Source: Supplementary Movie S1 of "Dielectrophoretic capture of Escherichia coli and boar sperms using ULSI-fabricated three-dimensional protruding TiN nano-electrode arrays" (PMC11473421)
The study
The authors build chips carrying arrays of protruding titanium nitride nano-electrodes, about 200 nm wide, and test how live E. coli (DH5α) and boar sperm behave when an alternating electric field is applied (dielectrophoresis).

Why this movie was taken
To watch live, unlabelled bacteria on the chip with the field off and on. For this test the paper describes 10 µL of suspension in deionized water (1.8 × 10^8 CFU/mL) under a coverslip, with a 9 Vpp, 3 MHz sine wave. Single microscope view, no fluorescent marker. The array consists of hexagonal unit blocks with inner and outer electrode rings; the alternating signal is applied between the rings. "Off" and "On" labels are taken to give the field state. A red arrow is added in some frames; its meaning is not stated. Playback 2x; no clock. Scale bar 15 µm.

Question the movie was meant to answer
Does the position or movement of the bacteria relative to the electrodes differ between field off and field on, and if so, how?

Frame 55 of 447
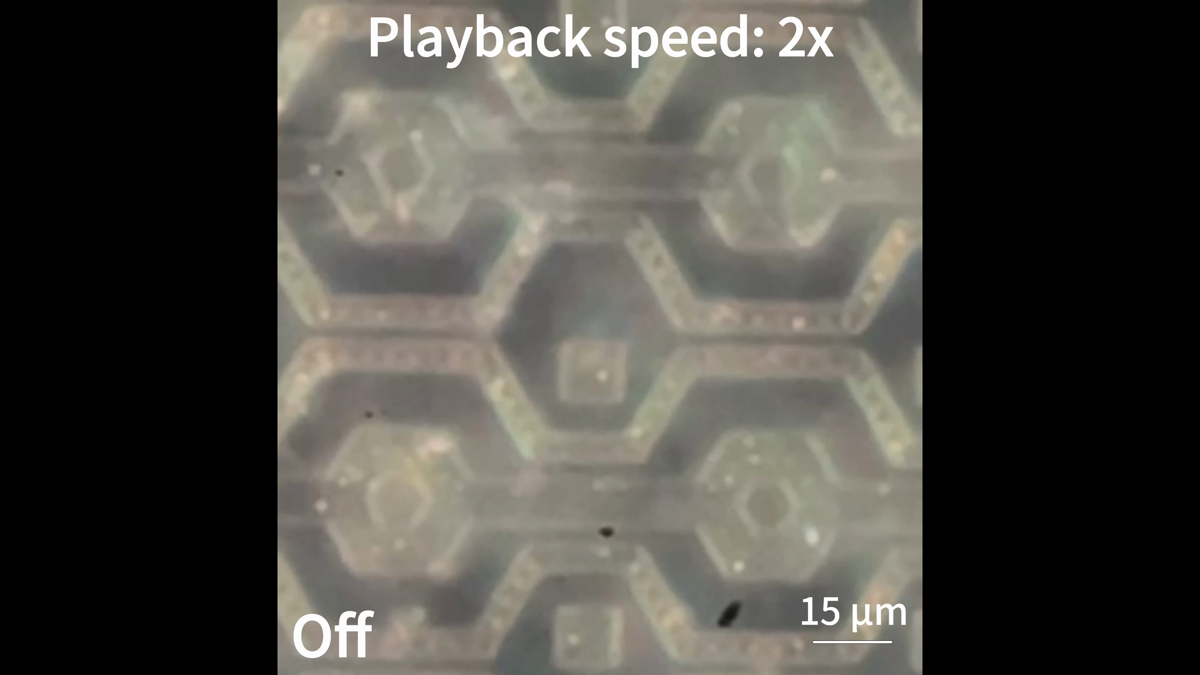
The system is a thin film of live E. coli over electrode hexagons, each a central island inside an outer ring. A DH5α cell is a rod roughly 1 by 2 µm, with a thin insulating membrane around a cytoplasm rich in ions. DH5α usually swims poorly, so without a field I would expect mostly Brownian jiggling, drift with the fluid, and some sticking to the surface. Deionized water conducts far less than cytoplasm. From other work, at megahertz frequencies the field couples through the membrane capacitance and polarizes the cell interior, so a live cell should be drawn toward field maxima at electrode edges and nano-tips (positive dielectrophoresis). The experiment asks whether switching on the field produces that pull.

The field is now off, and the cells have no evident common destination: bright specks of about 1–2 µm, the probable bacteria, lie scattered over the central islands, the rings, the small square pads and the spaces between. Some specks already sit on electrodes, so only later gain or movement toward them would count as capture. Without a label, single cells are hard to tell from the regular dots along the rings, probably nano-electrodes, and one frame cannot show which specks are moving.

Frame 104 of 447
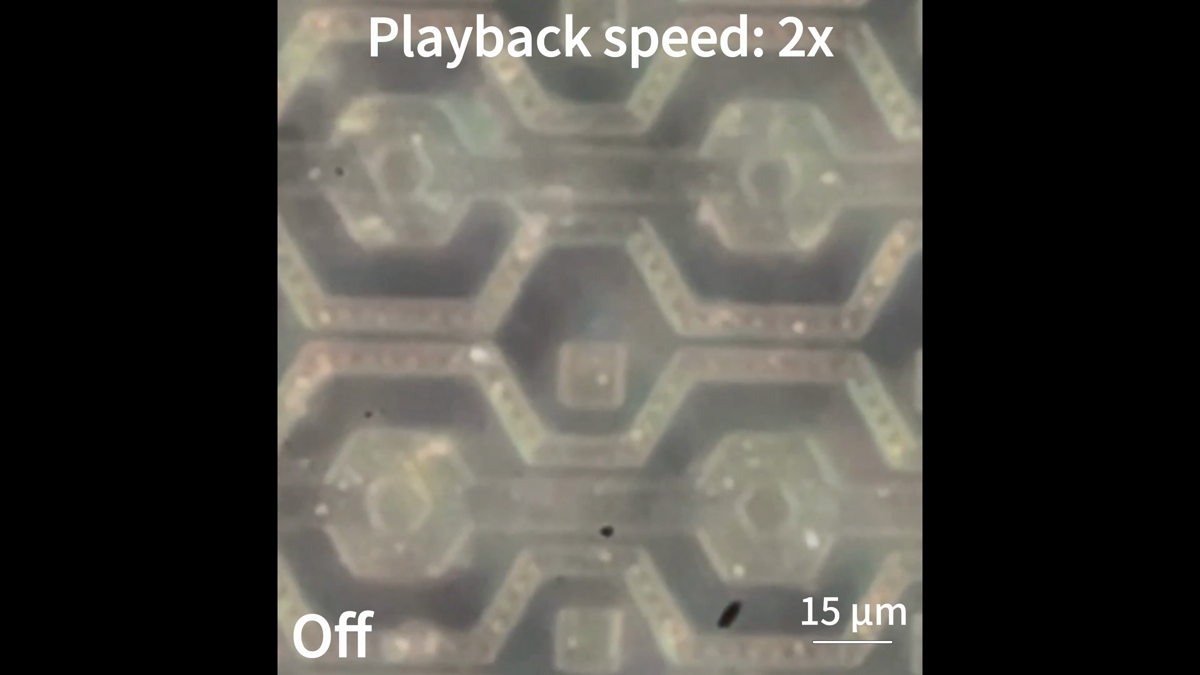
With the field still off, the probable bacteria split into two groups: cells held at the surface and cells still drifting in the film. Many specks keep their places throughout, including those on the square pad, beside the upper-left island and on the lower-right island. Free cells of this size should jiggle visibly, so these are probably stuck, though some could be fixed chip features.

Other material moves or changes focus. A compact speck on the lower edge of the upper-left island fades away, while a bright particle becomes sharp at a corner of the central-left outer ring. A faint blur seems to shift toward that corner by a few micrometres first, which suggests a cell drifting and sinking into focus, by Brownian motion, fluid flow or settling rather than directed swimming.

This is a useful baseline: a particle can reach an electrode corner without any field. A single arrival after switch-on would therefore not prove dielectrophoresis; many cells moving together toward electrodes would be stronger evidence.

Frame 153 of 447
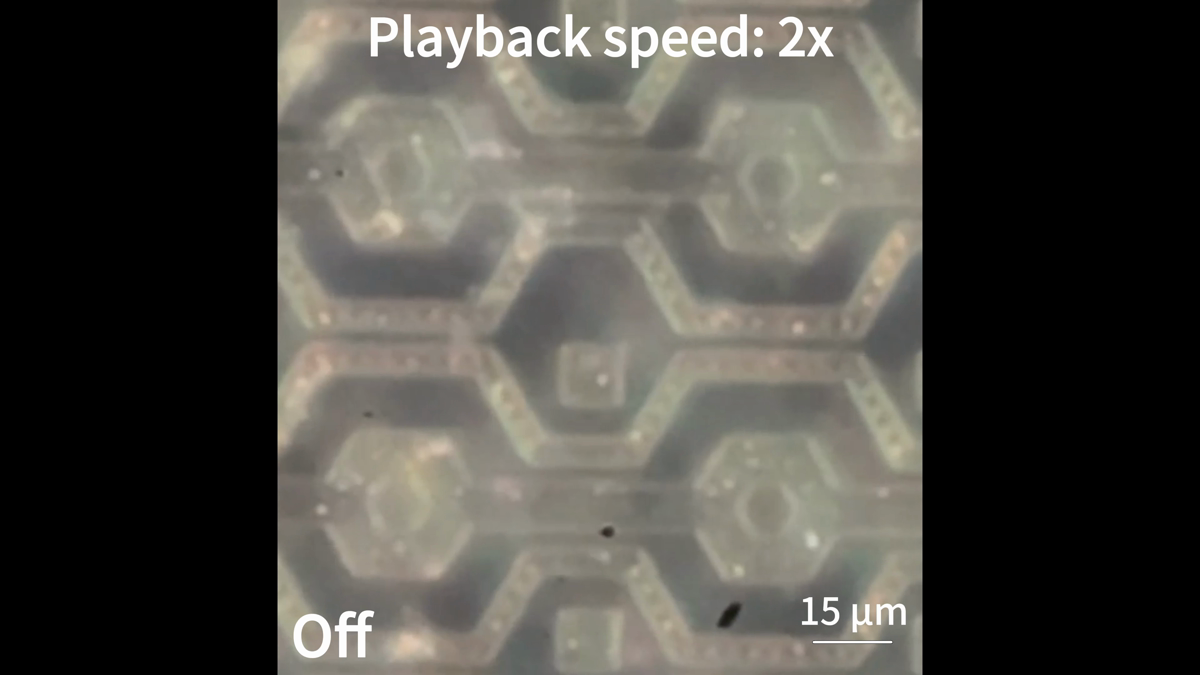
The unpowered chip still does not hold the loose cells: the particle that came to the central-left ring corner is not stably captured. It disappears, returns at nearly the same place, then weakens, leaving only a diffuse patch near the corner and the gap between the rings. A free or loosely attached rod would behave this way, as Brownian motion rotates it and shifts its height in and out of focus, though exchange between different cells is also possible.

The speck on the lower edge of the upper-left island, which I described as fading away, has not simply left, because it brightens, dims and brightens again within a small area. It is probably a weakly tethered cell or small clump rocking at the surface.

The specks on the square pad and lower-right island stay put, so focus drift of the whole view is unlikely to explain these changes. With the field off, residence at an electrode is therefore variable, and flicker alone should not count as arrival or release.

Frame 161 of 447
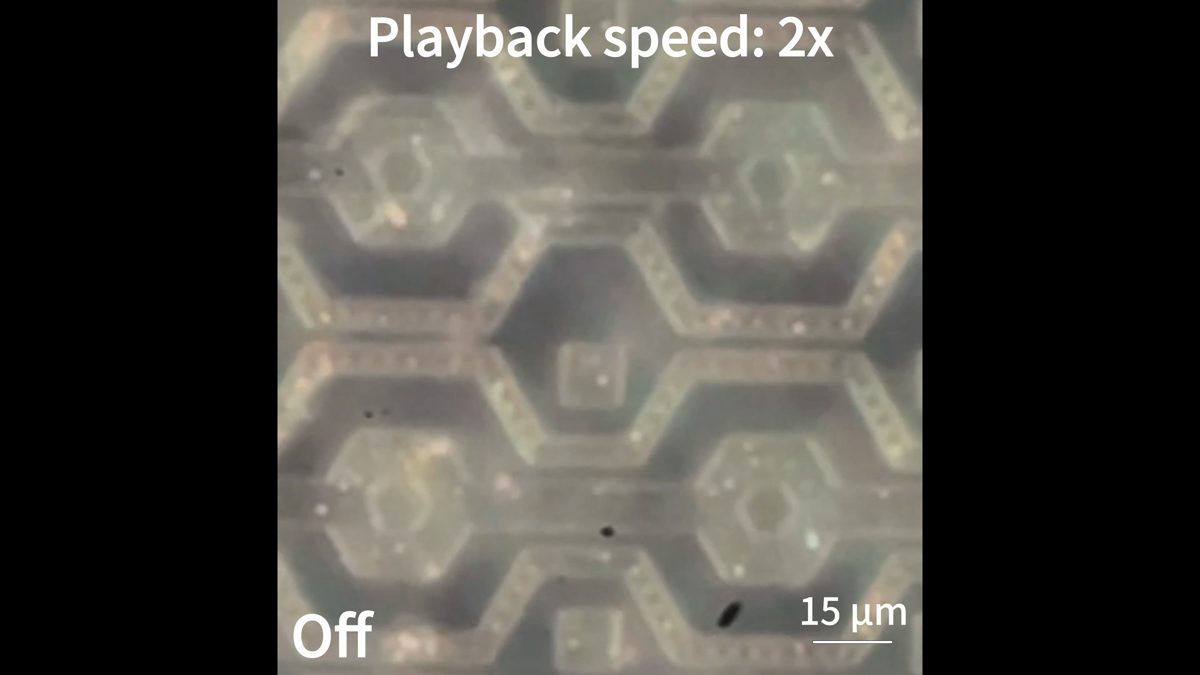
With the field still off, the cell or small clump at the lower edge of the upper-left island keeps turning on the spot. It goes from compact to a longer, bent outline, then to a short slanted one, while staying within a few micrometres of the same place. This strengthens the idea of a loose tether: thermal motion probably swings and tilts the free part. The bend and the extended length, several micrometres, favour a pair or clump over one rigid rod.

Beside it on the same island, a diffuse patch sharpens into a small elongated speck, probably another cell sinking or tilting into focus. The haze at the central-left ring corner meanwhile weakens further, so nothing compact is held there now.

The specks on the square pad and lower-right island do not move. Cells therefore reorient and change height individually, with no shared direction, so rotation or sharpening of a single cell cannot serve as a sign of dielectrophoresis later.

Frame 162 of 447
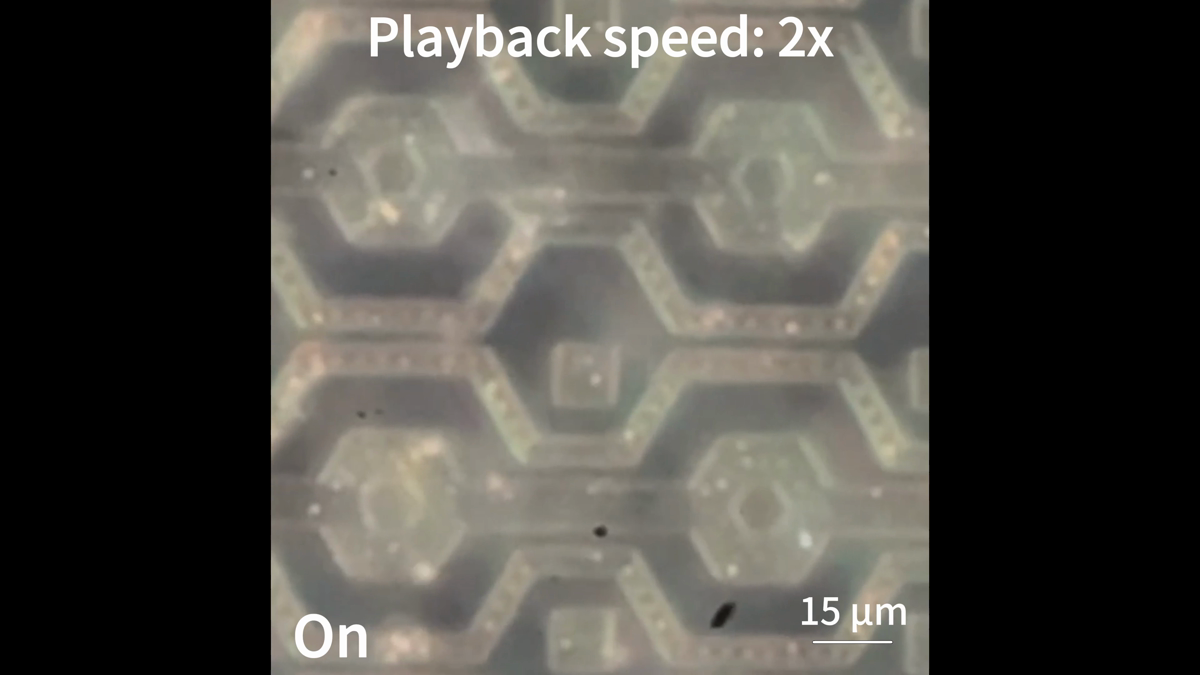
The label now reads "On", so the field should be acting on the cells, but they have not yet visibly moved in response. The probable bacteria on the square pad, beside the left-hand islands and on the lower-right island keep their places relative to the electrodes. The whole chip shifts sideways by about 1.3 µm together with its cells and the picture border changes, so this is a join between clips or a camera shift, not cell transport.

Induced charge should build up in a cell within microseconds, whereas viscous drag limits how fast the cell can then travel. An unchanged scene at this instant therefore fits either a very short exposure to the field or a label that runs slightly ahead of it. The loosely tethered cell or clump on the upper-left island keeps a similar short, slanted outline, suggesting that little time was cut out.

A bright speck at the lower corner of the lower-left island looks stronger and rounder. A cell could be drawn in there, but the earlier flicker was as large, so this is only a site to watch.

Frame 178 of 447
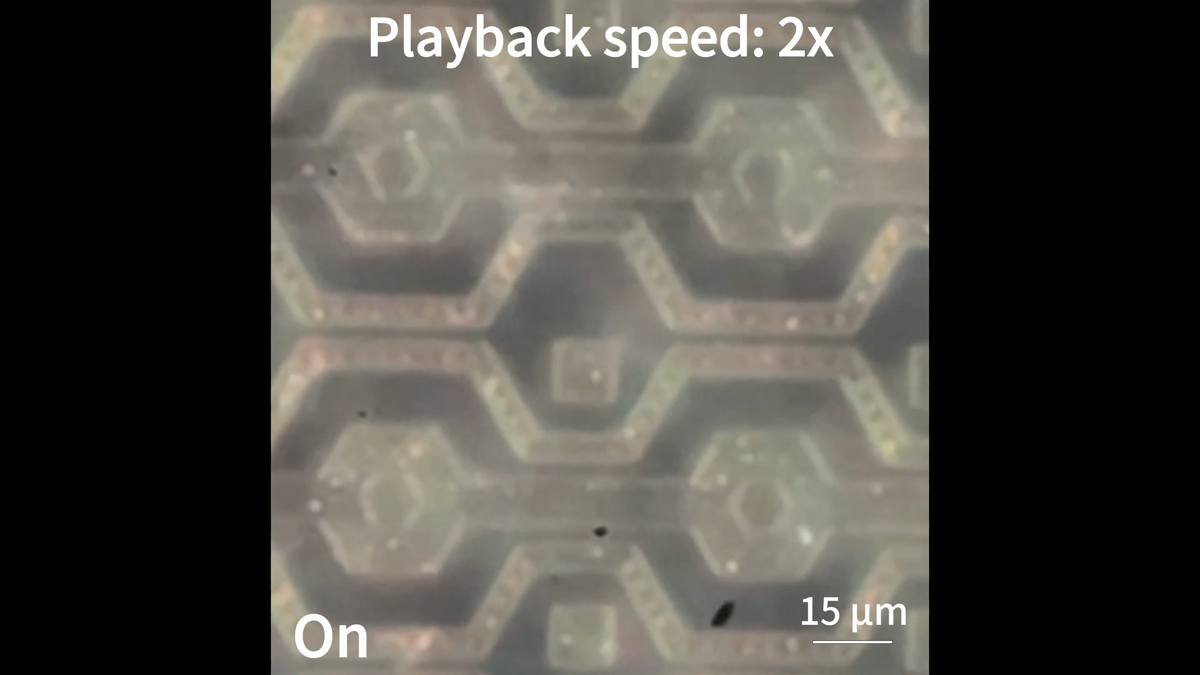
The loose cells respond all at once: the film over the left-hand blocks clears, and material gathers at electrode edges. The scene stays as it was without the field through frame 166, so the effective start is probably the next frame. At 167 the tethered cell or clump leaves its spot on the upper-left island, the haze beside that island vanishes, and the haze in the gap between the central-left rings disappears.

The losses are matched by gains nearby. A compact bright spot appears on the island's upper-right edge, then dims by 172, while the island's upper and lower edges and the end of the neighbouring ring bar become brighter and stay so. Suspended and weakly tethered cells have probably been pulled a few micrometres onto the electrode edges, the direction positive dielectrophoresis predicts. A cell flattened against a bright edge is hard to see, which may be why the spot seems to vanish. Which cell went where is not resolved, and missing footage at the join could exaggerate the suddenness.

The chip itself does not shift at 167, so a camera jump does not explain it. The haze and corner speck on the lower-left island also fade. Specks on the square pad and lower-right island stay put, so firmly stuck cells, or fixed features, resist.

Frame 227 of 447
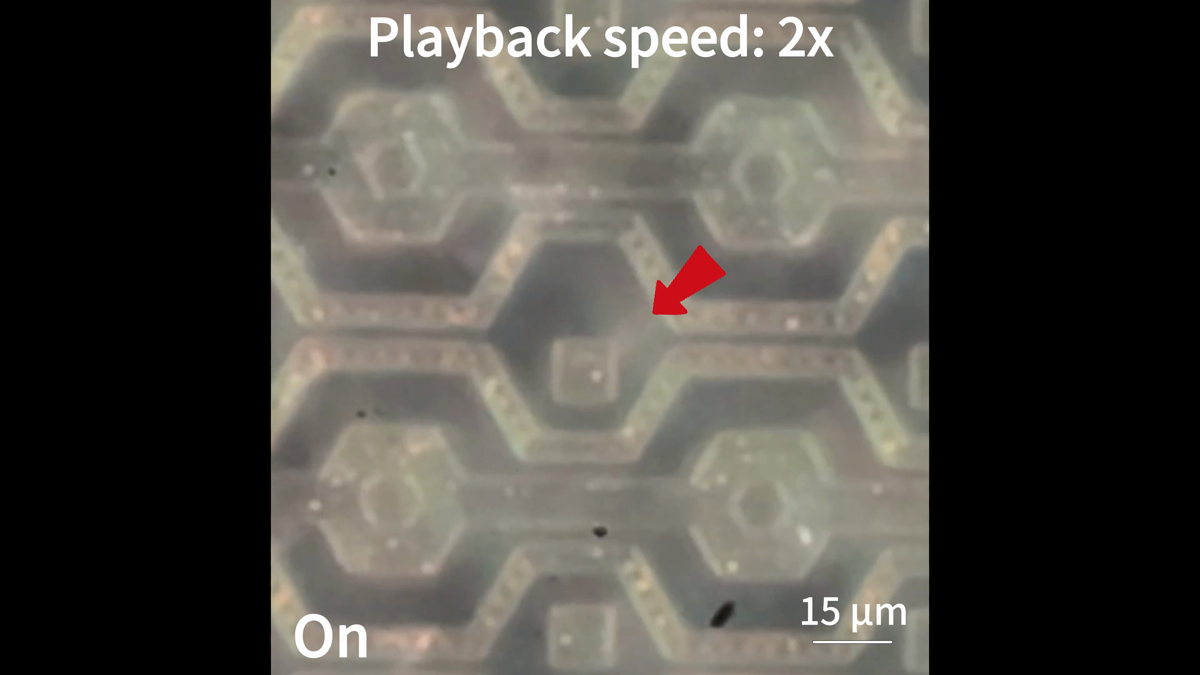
With the field on, the film becomes quiet and cells that reach an electrode stay there, although one suspended cell or small clump is still free. The part of the field that changes over 40 frames falls from about 5–6% before switch-on to about 1%, as expected if most loose cells near the surface are now held. At about frame 200 a bright speck appears on the ring arm beside the lower square pad, where none was seen before, and remains. This probable new arrival was not followed on its way in, so settling could also have delivered it.

The free cell is a hazy patch in the space between the square pad and the central ring corner. It condenses from about 188 and hovers within roughly 2–3 µm near the pad's upper corner without becoming a sharp speck. The added arrow marks it from 193, but bobs rhythmically in place and does not trace its path.

The pad lies outside both rings of each block, between neighbouring outer rings. If those outer rings carry the same signal, the field there is weak and the cell is left mostly to Brownian motion and fluid flow; this is a guess, as is its height in the film. The specks on the pad and lower-right island keep their places.

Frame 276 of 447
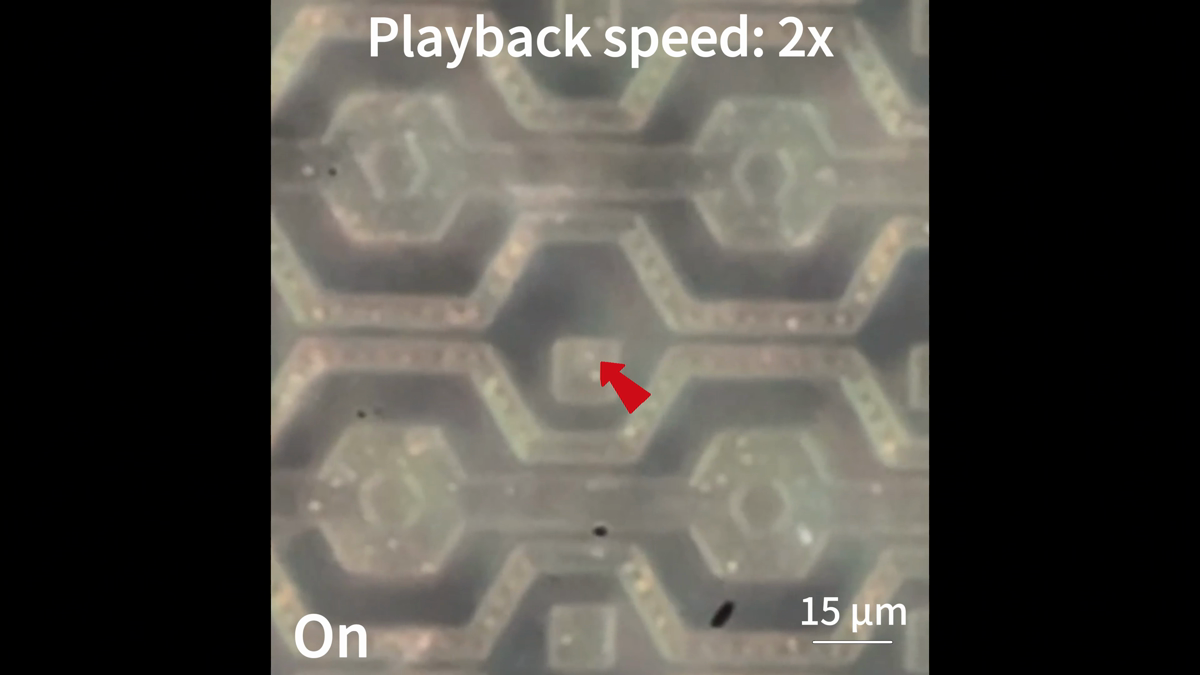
The suspended cell or small clump moves over the square pad and lingers there, while another cell or clump is captured at an electrode edge. The hazy cell sits beside the pad's upper corner at about frame 235, slides about 8 µm across by 260, and then stays over the pad's upper half, with a brighter centre above the long-standing speck. This drift of roughly 0.3 µm per frame is gradual, and the patch remains soft, so the cell is probably still above the surface. Flow, settling or a weak field force could each carry it, and the pad's electrical connection is not stated.

A more abrupt arrival occurs at the lower-left edge of the upper-left island. The edge brightens at about 258–260, then a compact speck or short row of specks stands just inside it and is still there at 276. The flash followed by a fixed speck fits a cell pulled quickly onto the inner electrode and then held, as positive dielectrophoresis predicts, although its route in is not visible.

The two cells suggest how local the force is: near an electrode edge a cell is fixed within a few frames, while over the pad it keeps wandering. Other specks hold their places.

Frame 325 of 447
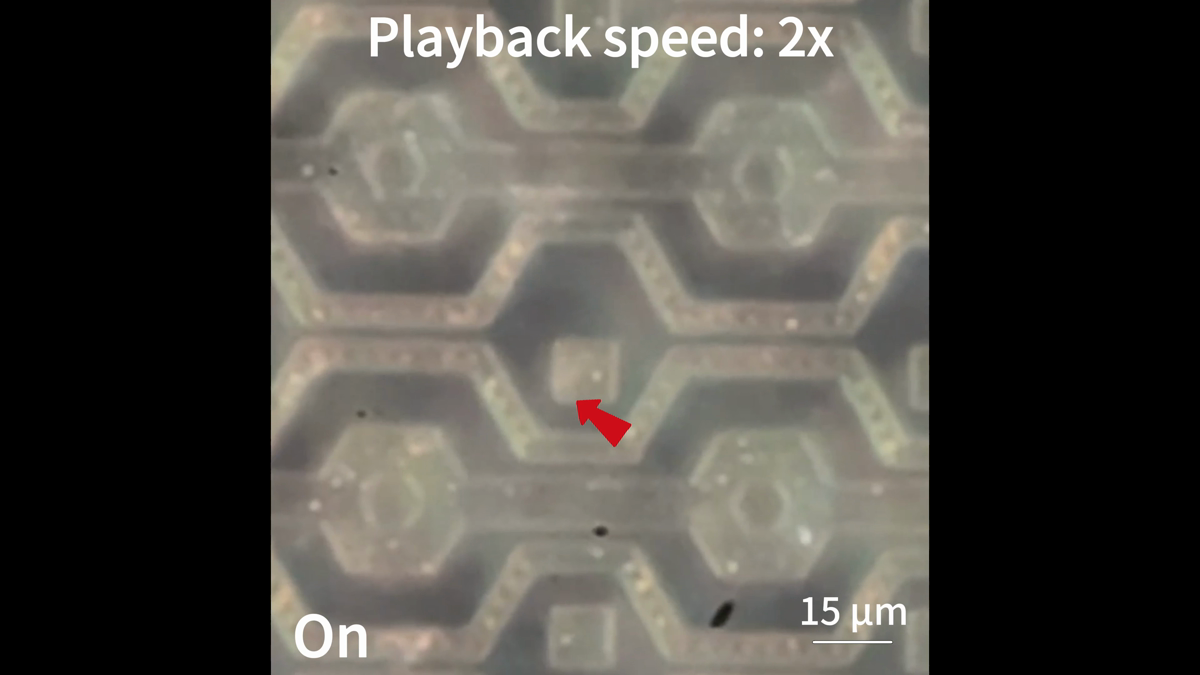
The hazy cell or small clump stays over the square pad but is not fixed there. Its patch softens and strengthens several times, probably as the cell tilts or changes height, and its centre drifts about 7 µm from the pad's upper half to the lower left between frames 276 and 325, most of it after about 300. It becomes strongest at about 316, which suggests that the cell is coming nearer to focus and to the chip surface.

This is a gradual shift rather than a jump. The added arrow changes position abruptly at 317, but the cell's patch moves smoothly through that moment. Slow fluid flow or a weak field force could carry it; with the real time per frame unknown, Brownian motion cannot be excluded.

The behaviour differs from that at the electrode edges. The specks that arrived on the ring arm beside the lower pad and on the lower-left edge of the upper-left island with the field on remain fixed, whereas the cell over the pad keeps moving. The pad therefore does not act as a firm trap, perhaps because the field around it is weak. The drift carries the cell toward a corner of the neighbouring outer ring, where the gradient should be steeper. Other specks hold their places.

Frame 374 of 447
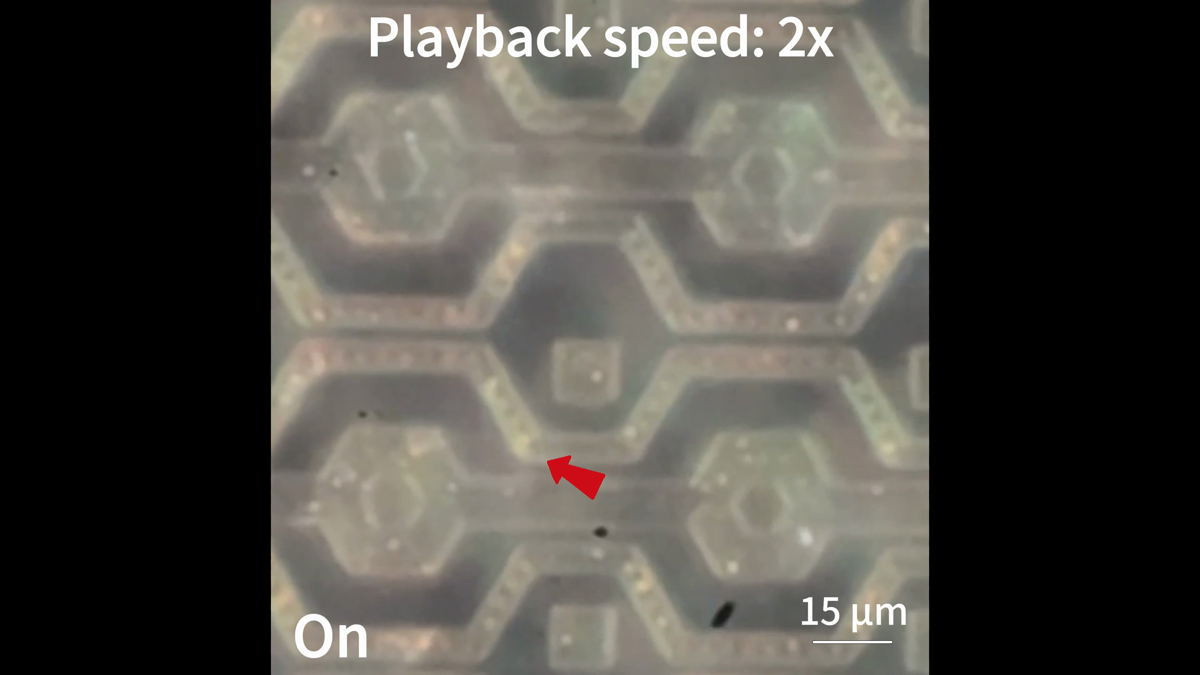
The hazy cell or small clump snaps onto a corner of the neighbouring outer ring, and this time its path can be followed. It lingers at the pad's lower left, sharpening to its strongest at about frames 338–342. It slides off the pad's edge at 345–347, is in the gap at 348–349, and sits at the ring corner at 350. The last three steps are about 2, 3 and 7 µm per frame, so the cell speeds up as it nears the electrode.

Acceleration into a corner is what positive dielectrophoresis predicts, because the force grows with the gradient of the squared field, which rises steeply near edges and nano-tips. Brownian motion would not speed up toward a target, and a cell of this size would need on the order of a minute or more to diffuse the 12 µm covered here. Steady flow or swimming would not readily explain the acceleration and abrupt stop, though field-driven flow near the edge could contribute.

The corner brightens in one step, then slightly dims and stays well above its earlier level to 374, as expected if the cell has been held there. A speck at the left edge of the lower-left island also blurs into a streak at 374, perhaps rocking or coming loose; most others stay put.

